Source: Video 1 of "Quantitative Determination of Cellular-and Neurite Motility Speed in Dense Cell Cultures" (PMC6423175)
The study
The authors develop image-analysis software that segments cells and cell parts in time-lapse series and measures how fast they move, and test it on several kinds of cultured cells and on simulated cells.

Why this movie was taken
It is the test case with bright moving objects on a dark background. It shows a large, flat glia cell from a primary culture of embryonic (E14) chicken telencephalon, with acidic organelles stained by acridine orange (100 nM). Staurosporine (0.1-1 µM in the study; dose here not stated) is added by perfusion during the series, with imaging paused for about 1 min; the frame of addition is not given. Colours are not two dyes: two consecutive images are overlaid, one in red and one in green (the paper is inconsistent about which comes first). Yellow means the two overlap; separate red and green mean a change between them. The inset at lower right plots the software's COPRAMove motility value against frame number. The printed clock runs from 00:00:00 to 00:06:00; the methods give one image every 2 s, which does not match it for 361 frames. No scale bar.

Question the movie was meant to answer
How do the labelled organelles move over time, and does their movement differ before and after the drug is added?

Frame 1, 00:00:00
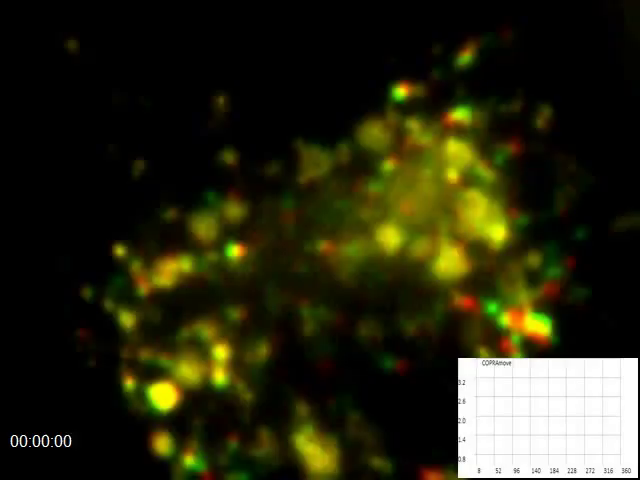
This flat glia cell from embryonic chick telencephalon carries many acidic organelles, most likely late endosomes and lysosomes. Their proton pumps acidify the lumen, and acridine orange, a weak base, becomes protonated and trapped there, so the signal reports where acidic compartments are rather than one specific protein. In other animal cells, kinesins carry such organelles outward along microtubules and dynein carries them inward, with pauses and reversals, which lets them meet and fuse with incoming endosomes and other cargo. Staurosporine inhibits many kinases, so the experiment asks whether kinase signalling affects this traffic, whether through motors, adaptors or the cytoskeleton.

At the start, two populations coexist. The larger, clustered organelles, in the broad group on one side of the cell and in scattered bodies on the other, occupy nearly the same place in both consecutive images, so they are almost stationary, perhaps tethered or crowded. Many small organelles, especially around the margin of the large cluster, appear as displaced pairs, so they have moved between exposures, probably by motor transport; focus drift would shift neighbours together, and these sit beside unmoved ones. Direction cannot be read because the image order is uncertain. The motility plot is still empty, and I take this as the likely untreated baseline.

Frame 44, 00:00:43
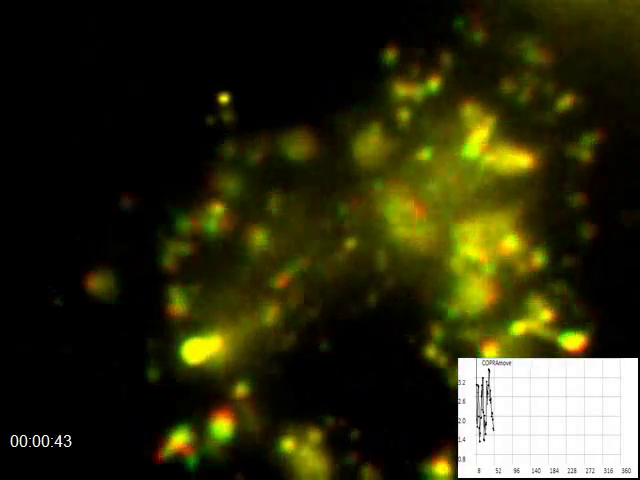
The acidic organelles move in a stop-and-go way, and the larger ones do too: my earlier "almost stationary" holds only between two consecutive images. In the first two seconds small organelles across the cell change place together far more than in the images that follow, which suggests a longer gap or a refocus rather than a burst. The brightest body, on the side of the cell opposite the main cluster, keeps its place until about clock 00:00:29, then shifts toward the cell's middle and lies beside or merges with a second signal. A small spot outside the main groups stays put, so stage drift is not the cause. A brief release from tethering or a burst of motor pulling would fit.

In the first seconds signal forms a thin strand from the main cluster toward the margin. By 00:00:20 its inner end has left the cluster, by 00:00:26 most of the signal has gathered into one compact body near the margin, and around 00:00:30 this breaks into separate organelles. A tubular lysosome detaching and drawing in would explain the sequence; organelles running outward one behind another along a microtubule bundle are not excluded.

Motility swings between roughly 1.3 and 3.5 without a sustained fall, consistent with intermittent transport and no visible drug effect yet.

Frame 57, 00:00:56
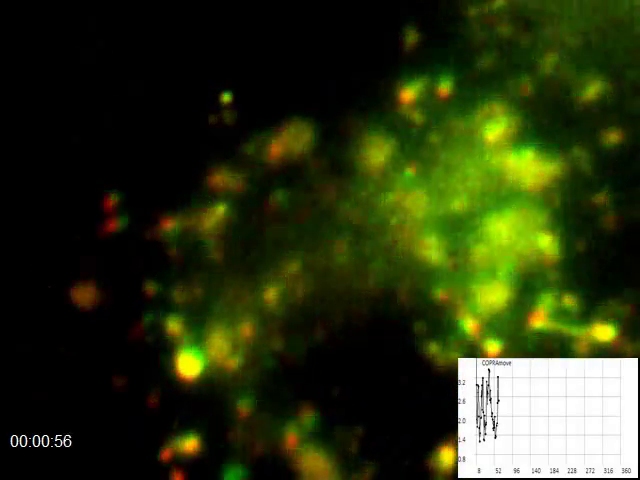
The organelles go through a quieter spell: until about clock 00:00:54 most overlap between exposures and motility stays low, near 1.5, although a few small ones still step along the cell margin and the lower edge of the cluster.

The brightest body, two-lobed at 00:00:43, becomes compact and shifts outward, leaving dimmer signal on its inner side. This makes the earlier contact more likely temporary docking than complete fusion, though later fission is possible. Near the cluster, two acidic bodies stay joined by a thin bridge as the gap between them widens. This strengthens the tubular-lysosome reading, probably with the ends pulled apart by motors, but a shared track is not excluded.

At 00:00:56 diffuse signal spreads through and beyond the cluster in mainly one exposure, while several peripheral organelles are stronger in the other. A refocus or illumination change, perhaps at the perfusion pause, or dye leaking from the organelles could explain it. The motility jump around this time, to about 3.3, is therefore weak evidence for faster transport or a drug effect.

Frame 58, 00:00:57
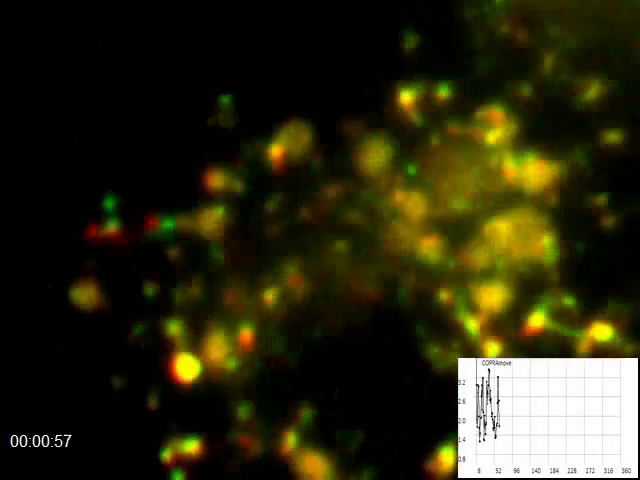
The acidic organelles still hold their dye and keep moving: the diffuse haze has gone, while bodies in the cluster stay bright with clearer edges. Several bodies seen only in the second colour at 00:00:56 now occupy the same places in the other colour, so image order, and thus direction, can be read after all. The haze belonged to the earlier exposure of that pair and had already faded in the later one. Its rapid loss favours a focus or illumination disturbance over lasting dye leakage or loss of acidity; a perfusion link remains a guess.

On the side opposite the cluster, one small organelle steps outward and another near the margin probably continues outward, consistent with kinesin-driven runs if microtubule plus ends face that way. The bridge between the two bodies is faint in the later exposure, so it may be thinning or breaking.

Motility falls to about 1.8, within its earlier range, so neither the jump nor this drop shows a drug effect.

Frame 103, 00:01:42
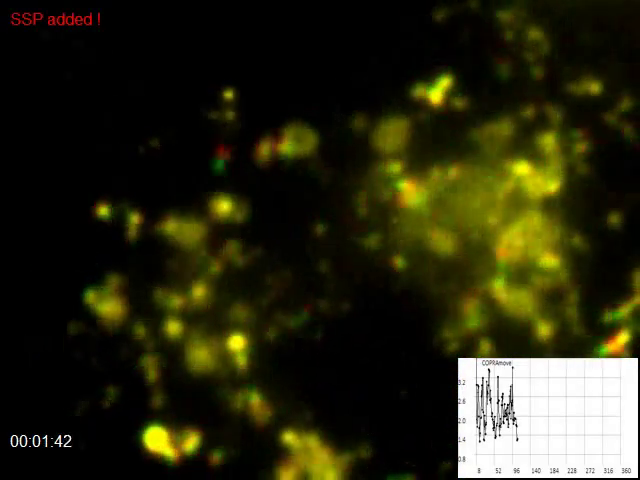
The cell keeps shuttling its acidic organelles up to drug addition, which is labelled from clock 00:01:40. Everything earlier is therefore probably baseline, and a perfusion pause is an unlikely cause of the haze at 00:00:56. In the group opposite the cluster, several small organelles leave a larger body in file and run outward until about 00:01:02, as if sharing one track. The brightest body holds still until 00:01:04, has run outward by 00:01:12, then pauses and makes small steps until it lies beside another organelle. This burst fits a brief win by one motor team or release from a tether.

The bridge I thought was breaking is bright and continuous at 00:01:04, which favours a tubular connection; by 00:01:20 the bodies have left that site. 

At 00:01:32 the small organelles and the brightest body are displaced at once while the large cluster bodies stay put. The change equals about two to three ordinary intervals, so a short imaging gap, perhaps at the perfusion, explains it better than a burst, and the motility spike near 3.5 just then probably belongs to it. Motility otherwise runs mostly between 1.8 and 3.0, then drops to about 1.4. Most organelles now overlap between exposures, but baseline lulls went equally low, so a staurosporine effect cannot yet be claimed.

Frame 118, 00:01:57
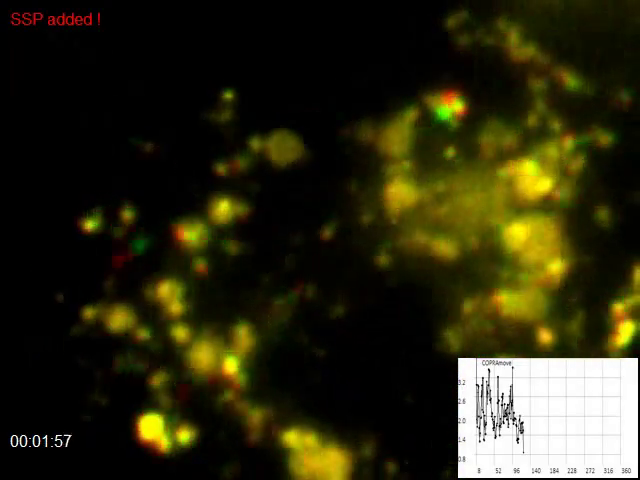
The glia cell still transports its acidic organelles after staurosporine is added, but the first hint of slowing appears. Motility stays mostly between about 1.4 and 2.1, without the baseline bursts above 3, and the last point falls to about 1.0, the lowest so far. Less simultaneous motor pulling would fit, but the run is short, the last point stands alone, and over several images the organelles still rearrange almost as much as before the drug.

Movement persists locally. The elongated group at the upper edge of the main cluster extends a thin arm toward it around 00:01:47, becomes compact by 00:01:50, and is still moving at 00:01:57. A small organelle in the opposite group also makes a long step then, so kinase inhibition has not abolished transport or its tracks.

Between 00:01:54 and 00:01:57 many bodies shift and look rounder together, so a focus change may contribute; their shape is not evidence of swelling or fusion. Retained dye argues against wholesale loss of acidity.

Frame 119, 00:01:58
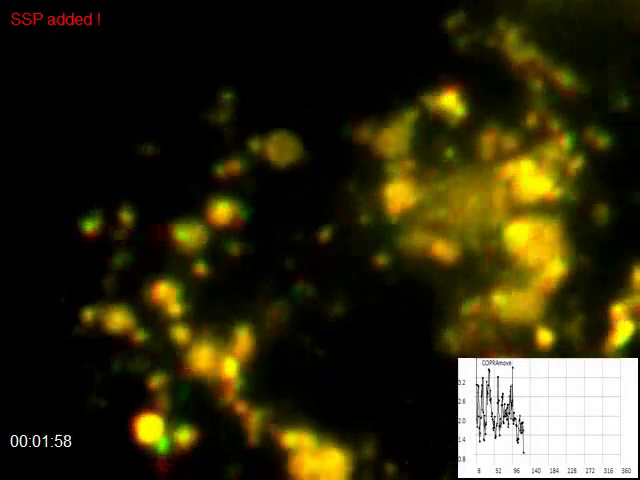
The glia cell's organelle traffic remains uneven under staurosporine: most acidic bodies hold their place while a few still travel. The lobe on the outer side of the brightest body, still joined to it at 00:01:57, now appears as a displaced pair: its earlier position lies at the contact and its later one farther out. It has left its large partner, either an organelle released from docking and pulled away by motors or a piece pinching off; the two cannot be told apart here. The separate small neighbour on the other flank keeps its place, so this is not drift. The organelle that made the long step at 00:01:57 is faint at its new site in the earlier exposure and lost in the later one, having moved or left focus. The elongated group at the cluster's upper edge now largely overlaps, so its move has paused.

Large bodies in the cluster brighten together, more in the later exposure, while some small peripheral ones dim. A focal shift explains this better than sudden extra acidification or fusion. The motility trace shows no clear new value beyond the low point near 1.0, so the slowing remains unconfirmed.

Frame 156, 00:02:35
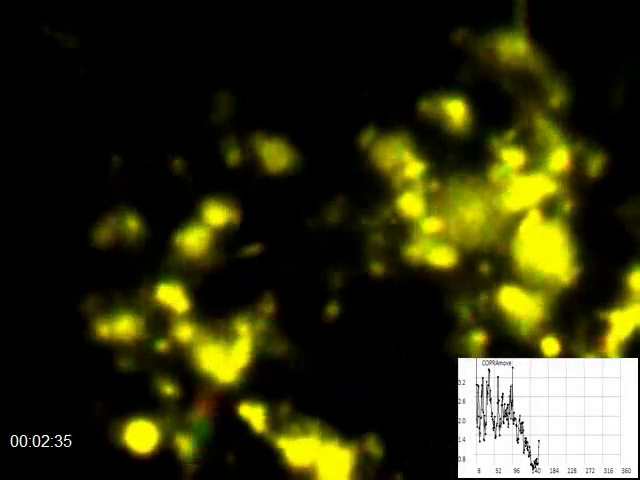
The cell's acidic organelle traffic now slows in a sustained way, confirming the slowing I had left open. From about 00:02:05 consecutive images differ only about a quarter as much as at baseline, and most bodies, dim peripheral ones included, overlap between exposures. Motility falls from about 1.0-1.4 to about 0.5, far below any baseline lull. A fall within tens of seconds of staurosporine fits lost kinase signalling to motors, adaptors or cytoskeleton better than cell death, which staurosporine usually causes over hours. Light damage from acridine orange could also contribute.

Transport is not abolished. Between the two organelle groups a small organelle runs inward from the opposite group until about 00:02:30, then reverses for a few seconds and nearly stops, as if opposing motors still take turns. The strand linking the middle and lower bodies clears into a gap, while a thin process appears at the cluster's upper tip by 00:02:23 and persists. The last motility point rebounds to about 1.4, too isolated to mean recovery.

The large cluster bodies brighten and reshape gradually, so dye is retained; crowding, focus or more dye uptake could explain this, and saturation may hide some motion inside them.

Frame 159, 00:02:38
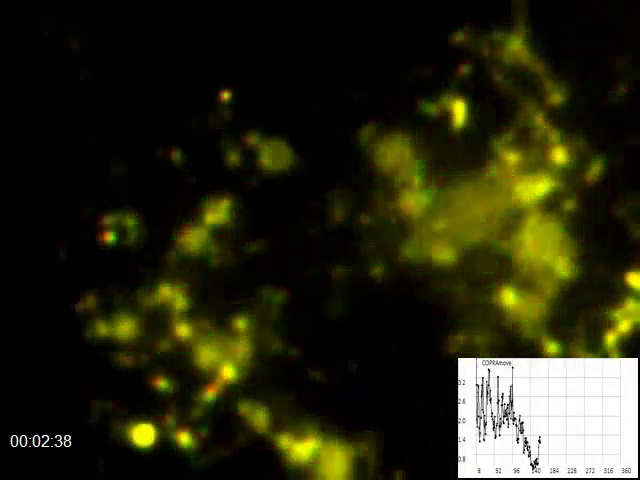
The acidic organelles did not change state in this interval. Between 00:02:36 and 00:02:37 bodies across the whole cell change together in a single exposure: the large saturated ones dim and shrink, while small ones turn into sharp points. A refocus, perhaps with lower exposure, explains this best. Sudden loss of acidity should dim small organelles too, yet they sharpen. The faint haze left around the main cluster could still include some leaked dye.

This qualifies my last note: drifting focus and saturation could have produced much of the bodies' brightening and reshaping, and probably deepened the fall to 0.5. They do not explain why small, unsaturated organelles also nearly stopped, so the slowing stands but its depth is unsafe.

In the sharper view, one body at the outer edge of the opposite group resolves into spots around a dark centre, perhaps clustered lysosomes or the rim of a vacuole. Small organelles there and near the brightest body still form displaced pairs, so some transport probably survives the drug. Motility near 1.5 spans the optical jump and cannot show recovery.

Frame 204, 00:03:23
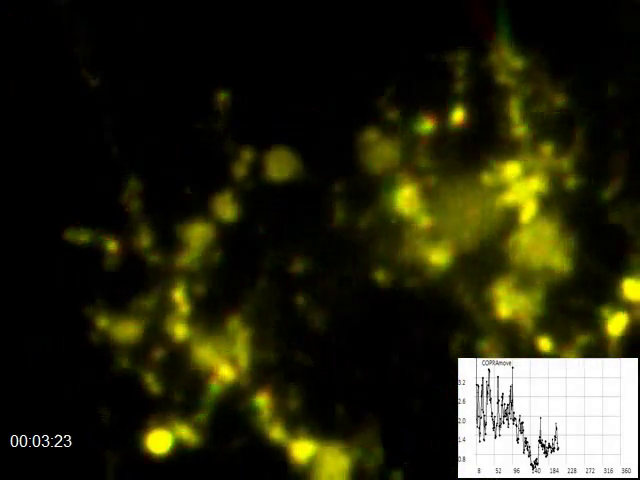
The cell's organelle traffic settles into a slow but active state under staurosporine. Motility stays mostly near 0.9-1.4, below nearly all baseline values, and consecutive images differ only about a quarter as much as before the drug although the views are now about as sharp as at baseline. Focus therefore cannot explain the slowing, though light damage remains possible.

Large bodies mostly hold position, and the brightest one creeps toward the cell's middle, nearing its small neighbour without its earlier outward bursts. That would fit weak, frequently interrupted motor pulling.

Some transport clearly persists. The elongated organelle by the cluster's upper edge resolves into two by 00:02:53, and the gap then widens, through undocking or fission. In the opposite group, the ring-like body gives way to separate moving spots, favouring clustered lysosomes over a vacuole rim, and a thin arm reaches outward by 00:03:23.

Between 00:03:16 and 00:03:23 large bodies across the cell turn crisper and rounder while a small peripheral one blurs, so a focus shift probably contributes to the motility spike near 1.9; recovery is not shown.

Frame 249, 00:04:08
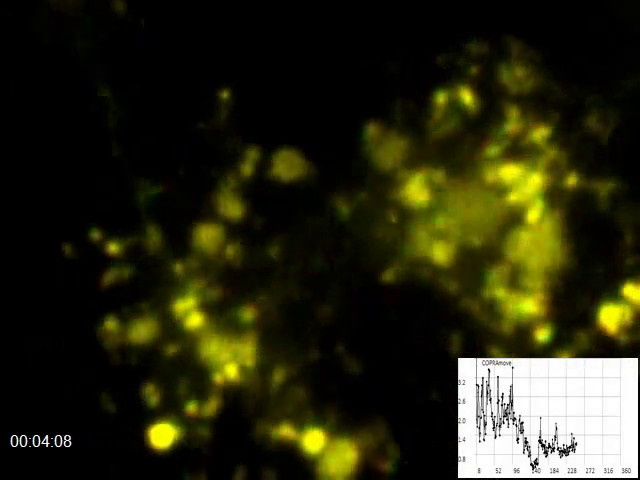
Organelle traffic holds a low plateau: the glia cell's motility stays mostly near 0.9-1.3, with one brief rise to about 1.6, even as image quality stays fairly steady. That persistence supports slowing after staurosporine, though cumulative light damage remains possible.

Fast transport has become rare rather than impossible. Small organelles between the two groups appear as widely separated pairs at 00:03:38 and 00:03:53, so motors and at least some tracks still work; fewer or shorter motor engagements would explain both observations.

The thin arm in the opposite group breaks into separate spots by about 00:03:46, favouring queued organelles or a fragmenting tubule. The brightest body touches its small neighbour until about 00:03:53, then separates from it, again more like docking than fusion. The pair at the cluster's upper edge shifts outward and closer together after 00:03:53.

Many large bodies shift slightly the same way, so the brightest body's earlier creep may partly be cell or stage drift.

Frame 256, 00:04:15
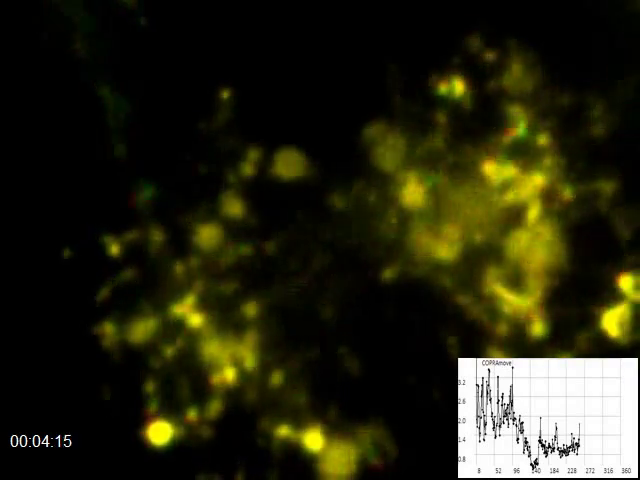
The glia cell still moves individual acidic organelles on its low plateau: motility stays near 1.0-1.3 until a last point near 1.9. The pair at the cluster's upper edge closes up mainly between 00:04:08 and 00:04:12, one member stepping toward the other, yet two peaks remain, so this looks like another approach or docking rather than fusion. A short motor run would explain it while neighbours stay still.

At the cluster's lower edge, a crescent of organelles around a dark centre is already present at 00:04:08 and gains a crisper outline by 00:04:15. They may line an unstained vacuole or form a curved tubule; because the rim was there before it sharpened, gradual refocusing explains the change better than organelles gathering now.

The final spike is weak evidence for recovery. A faint strip at the opposite margin appears around 00:04:10 and is lost in the later exposure at 00:04:15, while the cluster changes balance between exposures and large bodies beside it turn crisper. A focus or illumination change probably contributes, so the plateau still stands.

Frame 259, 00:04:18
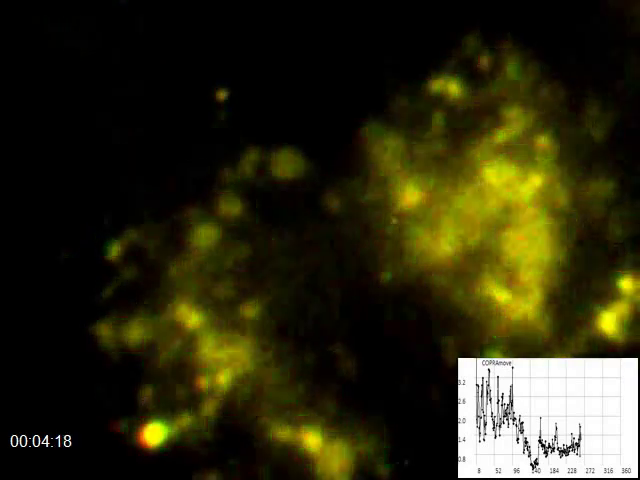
The brightest acidic organelle steps outward, so the glia cell can still produce a short transport run on the low plateau. At 00:04:18 it forms a displaced pair, its later position nearer the margin, while most neighbours overlap. A brief motor pull or release from a tether would explain this; small shifts shared by other bodies suggest that drift adds to its total displacement. A small organelle just beyond it appears mainly in the later exposure, having moved or come into focus.

The main cluster's change is probably not biological: large bodies brighten in one exposure, then blur into haze over the next two, while the isolated peripheral organelle dims and then reappears. A focus shift fits this better than sudden dye uptake followed by leakage, though slight leakage is possible. The crescent loses its outline too, so refocusing may have revealed it earlier. Motility drops from 1.9 to about 0.9, giving no sign of recovery, but blur may hide some motion.

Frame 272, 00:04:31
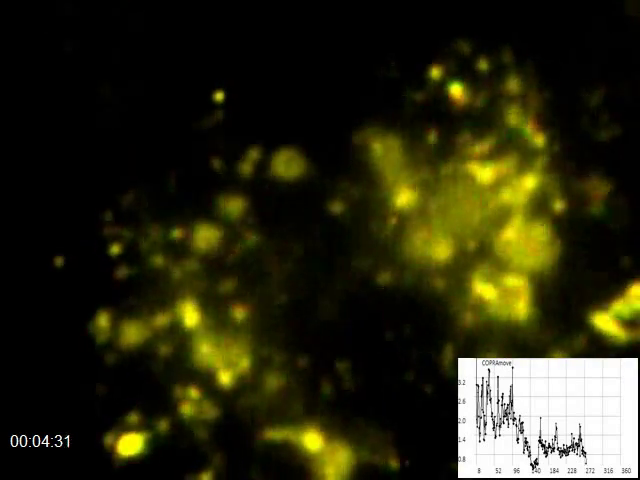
The glia cell keeps transporting a few acidic organelles in its slow state. The brightest body continues outward in small steps, pausing around clock 00:04:22-00:04:24 and ending clearly nearer the margin. Large neighbours stay nearly put, and the isolated organelle beyond the margin is still after the first two seconds, so drift can explain little of this travel, which fits intermittent motor pulling or repeated tethering. Small organelles near it form displaced pairs until about 00:04:24, but most overlap by 00:04:31.

The pair at the main cluster's upper edge separates again and leaves a clear gap, so its approach ended in contact at most rather than fusion.

The haze clears gradually and rounded bodies emerge, mainly through refocusing; this also makes lasting dye leakage less likely. At the right-hand margin beyond the cluster, two bodies give way to a more elongated, joined shape, either a tubular connection or close contact.

Motility falls to about 0.65, the lowest since the earlier trough, but further slowing does not follow: consecutive images match less well here than on the plateau, partly because focus and position are still settling. The traffic is slow, without a clear second loss.

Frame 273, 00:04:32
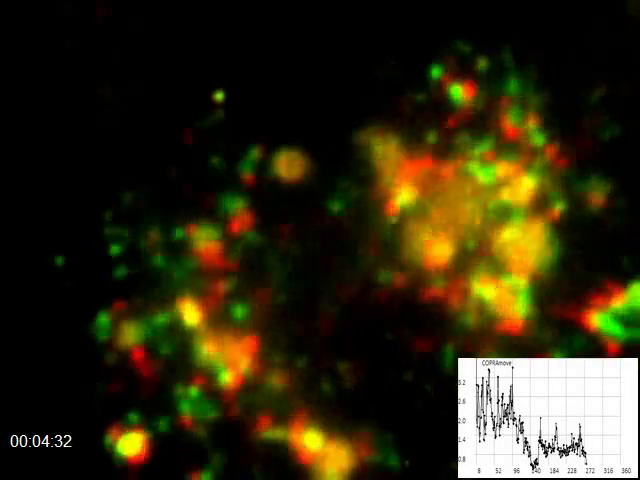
The glia cell's acidic organelles are suddenly found in a different arrangement across the whole cell, but this is probably not a burst of transport. Signal from the earlier exposure matches the layout at 00:04:31, while the later one shows many bodies beside the old sites or elsewhere. The brightest body, the large round one between the two groups and a small isolated organelle beyond the margin hardly move, so a stage shift alone cannot explain it.

More likely, imaging was interrupted and slow, intermittent motor runs accumulated over a longer gap, moving small organelles while large ones stayed crowded or tethered. A simultaneous focus or illumination change probably contributes: small peripheral organelles vanish without clear partners, and large bodies brighten in the later exposure. Whether the perfusion was changed here is a guess.

The elongated structure at the margin beyond the cluster also changes outline, by movement or refocusing. The motility trace shows no corresponding jump yet; a spike next would not by itself show recovery from staurosporine.

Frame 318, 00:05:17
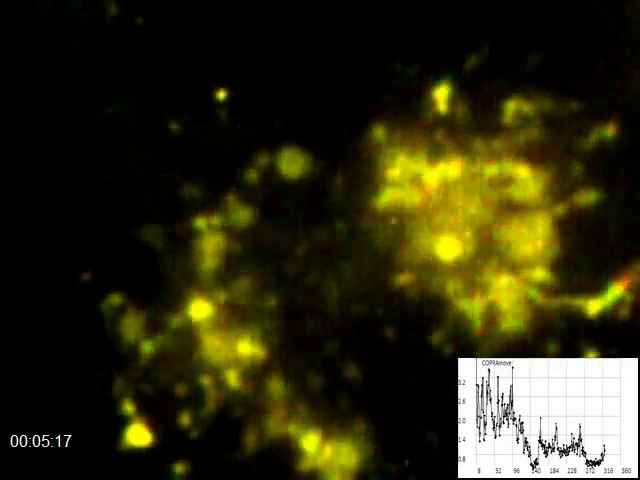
The glia cell's organelle traffic stays slow: from clock 00:04:40 most acidic bodies overlap between exposures, and motility stays near 0.6-0.7 until about 00:05:10. This is not the quietest spell, however. Consecutive images differ slightly more than on the earlier plateau, when motility read 0.9-1.3, while the large bodies are brighter and less crisp. Since the drug the motility value has tended to fall as the stained area grew, so the lower reading probably reflects imaging rather than a second loss of transport. The persisting slowness fits reduced motor engagement, but cumulative light damage could do the same. The rearrangement at 00:04:32 left no spike, so that pair was probably not scored as an ordinary interval.

Slow remodelling continues. From about 00:04:33 a thin strand links the main cluster to the marginal body, which stretches from a compact shape at 00:04:54 to an elongated one by 00:05:10, then a slender arm. A second, beaded strand extends outward and persists for tens of seconds, suggesting tubular lysosomes or organelles stalled along tracks.

Large cluster bodies gradually dim and lose their edges by 00:05:17, through defocus, bleaching or some loss of trapped dye. The late rise to about 1.2 accompanies this haze, so it does not establish recovery.

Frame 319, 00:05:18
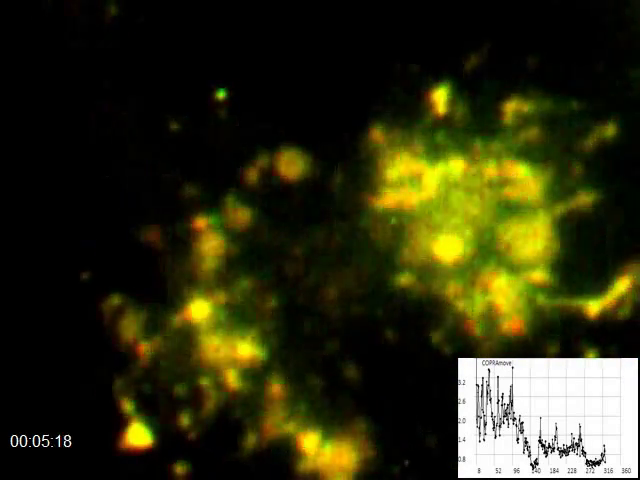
The acidic organelles have kept their dye and acidity: across the whole cell, rounded bodies regain strength and edges in the later exposure, while the haze in and around the main cluster belongs mainly to the earlier one. The isolated organelle beyond the margin dims at the same moment. A focus shift explains this opposite behaviour better than renewed proton pumping or dye uptake, so the dimming I described at 00:05:17 was probably mostly defocus, not bleaching or lost dye.

Little transport is evident. Many bodies in both groups are offset slightly in the same direction, suggesting small cell or stage drift rather than simultaneous motor runs. Two small bodies at the cluster's lower edge appear chiefly in the later exposure, probably by coming into focus, though a short step is possible. The strand to the marginal body persists, consistent with a stable tubule or stalled organelles. The motility trace shows no sustained rise, so recovery from staurosporine remains unsupported.

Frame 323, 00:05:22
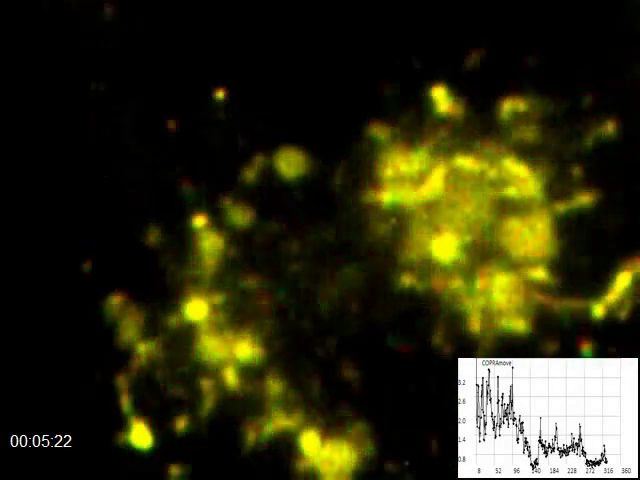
The glia cell's acidic organelles stay largely in place. The regained strength I described at 00:05:18 was the start of a brief optical excursion: the large bodies swell to saturation by about 00:05:20, while the isolated organelle and the slender strand fade, and by 00:05:22 both groups return nearly to their earlier layout. Reversal within seconds, in opposite directions for different organelles, fits a focus shift better than a pulse of proton pumping, dye uptake or fusion. It also suggests that the large bodies lie at a different depth from the peripheral ones, probably in a thicker part of the cell.

The strand to the marginal body reappears along the same path, so it was not broken, which again supports a stable tubule or stalled organelles. The marginal body's inner end looks slightly shifted, and a small organelle just below it forms a displaced pair, so limited local transport may continue. Motility is back near 0.6-0.7, leaving the slow state under staurosporine intact, with light damage still a possible contributor.

